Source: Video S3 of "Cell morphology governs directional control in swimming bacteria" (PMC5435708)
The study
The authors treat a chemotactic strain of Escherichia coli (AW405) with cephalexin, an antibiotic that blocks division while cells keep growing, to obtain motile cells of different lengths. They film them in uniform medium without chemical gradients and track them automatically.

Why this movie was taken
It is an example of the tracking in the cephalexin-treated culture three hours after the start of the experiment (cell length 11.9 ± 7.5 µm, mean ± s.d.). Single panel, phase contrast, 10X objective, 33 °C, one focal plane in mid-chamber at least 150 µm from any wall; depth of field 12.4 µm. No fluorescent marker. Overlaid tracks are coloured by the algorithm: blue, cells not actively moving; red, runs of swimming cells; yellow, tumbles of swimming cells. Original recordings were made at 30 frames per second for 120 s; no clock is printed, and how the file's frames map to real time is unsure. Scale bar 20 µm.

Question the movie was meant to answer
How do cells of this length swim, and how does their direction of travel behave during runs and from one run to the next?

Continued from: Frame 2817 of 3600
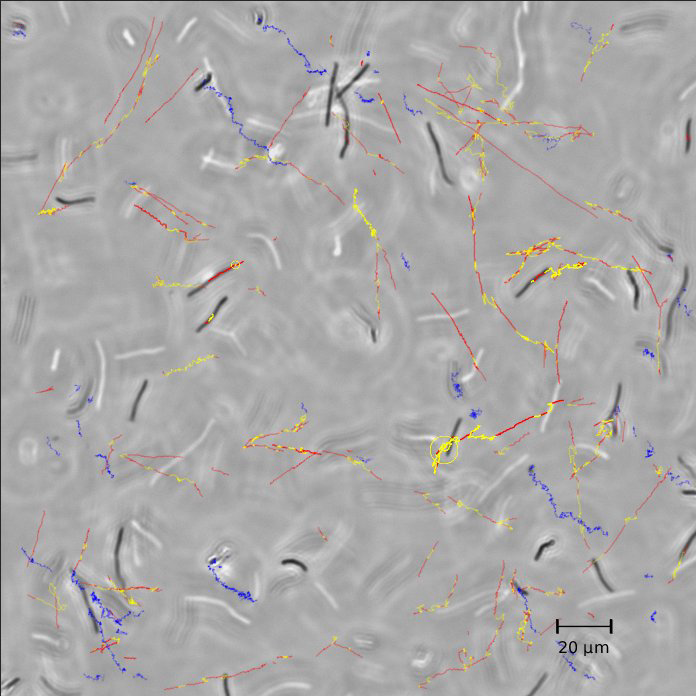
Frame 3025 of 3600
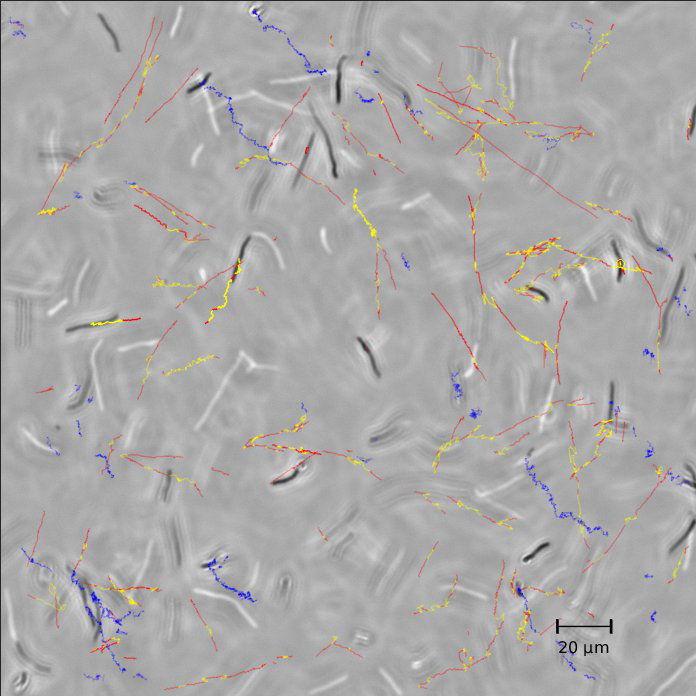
Collisions and prolonged tumbles turn the filaments, while otherwise they mostly keep moving along their own axis. Left of centre, the runner completes about 30 µm almost straight toward the lower left, then meets a filament climbing the other way. Both tracks end there, and what is probably the runner continues leftward on a flatter course, so contact may have deflected it. Its neighbour advances about 20 to 25 µm and steepens by roughly 20°, although scored almost entirely as tumbling; some flagella probably still gave net thrust.

Right of centre, a tumbling filament shuttles along its axis, rotates by about 65° and now looks much shorter, so it is probably also tilting out of plane. Near the lower edge, by contrast, another enters and swims over 30 µm upward, its axis turning by only about 25° through one brief tumble.

Above centre, the flexed filament and its partners line up, overlap and slide apart, so that contact was temporary. The kinked cell at the centre reverses its bend with little advance, probably by rolling about its axis.

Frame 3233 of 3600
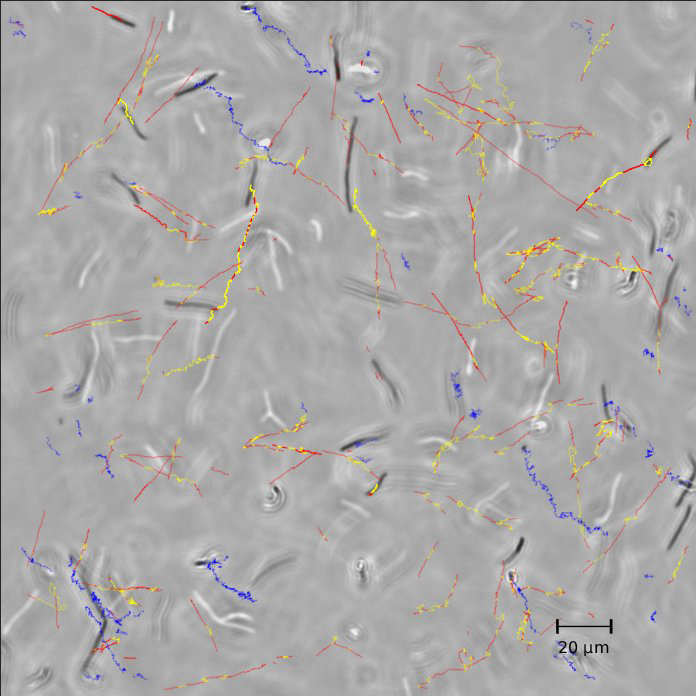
The filaments change thrust direction with little rotation, while a tumble can still tilt a moving body. The runner left of centre travels farther left, is scored as tumbling, then retraces over 30 µm almost along its incoming path, its bundle probably re-forming to push from the opposite pole. Below it, another filament climbs briefly, tumbles, then backs over 25 µm toward the lower left, its body tilting moderately.

Right of centre, a filament in the tumbling cell's former place, probably that cell tipped back into focus, swims leftward. Its body turns by about 55° in a smooth arc over roughly two seconds at the original frame rate, mostly through a tumble, without stopping, then it runs on until it leaves focus. Resting filaments turn far less in that time, so its own flagella probably steered it. The upper-right swimmer covers over 30 µm along a gently bending course.

The climbing filament advances nearly 30 µm and stays near its axis despite repeated tumbles, suggesting retained net thrust.

Above centre, the roughly 30 µm flexed filament touches its neighbour end to end, then parts; the straight "run" scored there probably reflects the tracker merging them, not swimming.

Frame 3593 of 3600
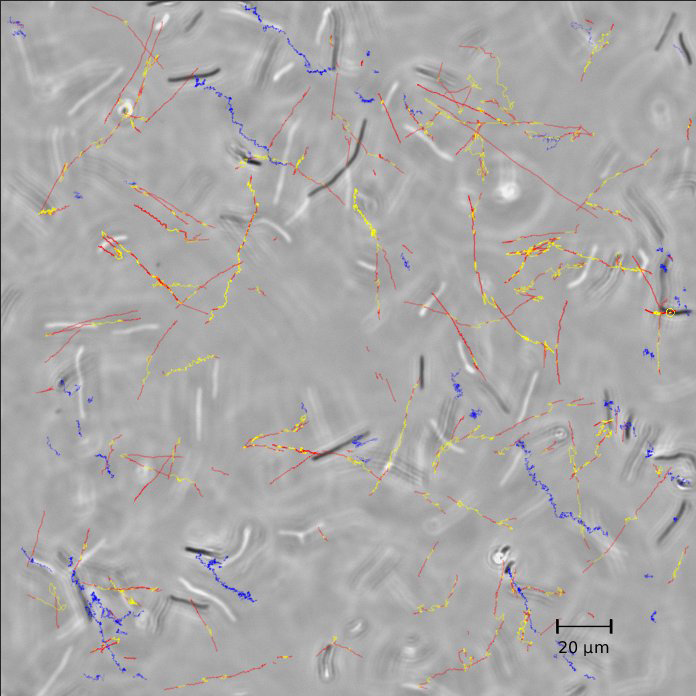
Filaments still travel mostly along their long axis, and sustained tumbling or contact sets that axis anew. Left of centre, what is probably the nearly horizontal filament from the earlier meeting first tilts by roughly 35°, then swims nearly 40 µm toward the upper left almost straight through repeated brief tumbles. It backs up several micrometres, advances again and leaves focus, probably as its bundle switches pushing direction.

Below centre, another climbs about 45 µm on a nearly straight course while scored mostly as tumbling. Such scoring therefore does not prove reorientation; probably a partial bundle kept net thrust.

By contrast, the upper-left tumbling swimmer rotates to horizontal, then tips nearly end-on with little travel, so its heading is lost in three dimensions. Nearby, a runner enters and swims about 30 µm to a resting filament, which afterward rotates by roughly 20°; the contact or Brownian motion could explain that. Above centre, the flexed filament again bows and swings without sustained advance.

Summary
Cephalexin leaves these *E. coli* growing without dividing, so motors and flagella are spread along a long, high-drag body. If the file keeps the original 30 frames per second, its 3600 frames span 120 s. By frame 297 (about 10 s), swimmers were holding nearly straight courses through short tumbles, while inactive filaments drifted together and rotated slowly, about 5° in a second. By frame 913 (30 s), several had reversed along their axis, probably because flagella re-bundled pushing from the opposite pole. A filament about 30 µm long swam some 40 µm along its axis (frames 1289–1745). Between frames 2129 and 2305 (71–77 s), one reversed and ran about 60–70 µm at roughly 18 µm/s without a scored tumble. Longer tumbles sometimes rotated bodies by 25–65° (frames 601, 1289, 2649–3233), the quickest far faster than resting filaments turn, so probably through uneven flagellar torque; some cells then swam along the new axis. Contacts also ended or redirected runs (frames 297, 601, 1513, 2481). Small deflections accumulated, bending paths over tens of micrometres. I saw no clear overall change in swimming behaviour across the movie.

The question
The movie answers partly. Filaments swim by runs and tumbles, travelling mostly along their long axis. Runs are nearly straight over about 20–70 µm (frames 1105, 2305, 3593), though some curve gently. From one run to the next, direction often changes little (frames 297, 1105) or reverses near 180° (frames 913, 2305, 3233); larger body rotations usually accompany sustained tumbling, tilting or contact. Elongation therefore does not abolish swimming or reorientation. The movie cannot show how this depends on length: it has no short-cell comparison, focus favours in-plane paths, tilting and overlapping cells mislead length estimates, and these selected tracks give no turning-angle distribution. Rotations of 10–15° over several seconds could be Brownian.

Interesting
1. Several filaments retraced their paths without comparable body rotation (frames 913, 2305, 3233); in one the axis stayed within about 10° throughout. Flagella may bundle toward either pole, letting long cells back out of obstacles. I am fairly sure of the reversals, but only guessing the mechanism. Fluorescently labelled flagella filmed during reversals would test it. A *cheY* deletion, with counterclockwise-only motors, should abolish reversals in open fluid if clockwise switching triggers them; jammed *cheY* mutants are known to reverse without switching [PMC7326100], so collisions must be counted separately.

2. Some cells scored mostly as tumbling still advanced, one by about 45 µm (frame 3593) and another by 20–25 µm (frame 3025). Several partial bundles might keep net thrust while some motors switch. The travel is clear, but scoring error remains possible. Flagellar imaging alongside the tracking, with varied scoring thresholds, would separate these.

3. The roughly 30 µm filament above centre bowed, swung and straightened with little sustained advance (frames 2129–3593). Unsynchronised flagella might bend a flexible body, but rolling of a curved cell or contact could explain it; a curved filament gliding near the scale bar flipped its curve in the same way (frame 1945), which favours rolling. I am unsure. Three-dimensional imaging of isolated filaments, compared with paralysed *motA* mutants, would test this.

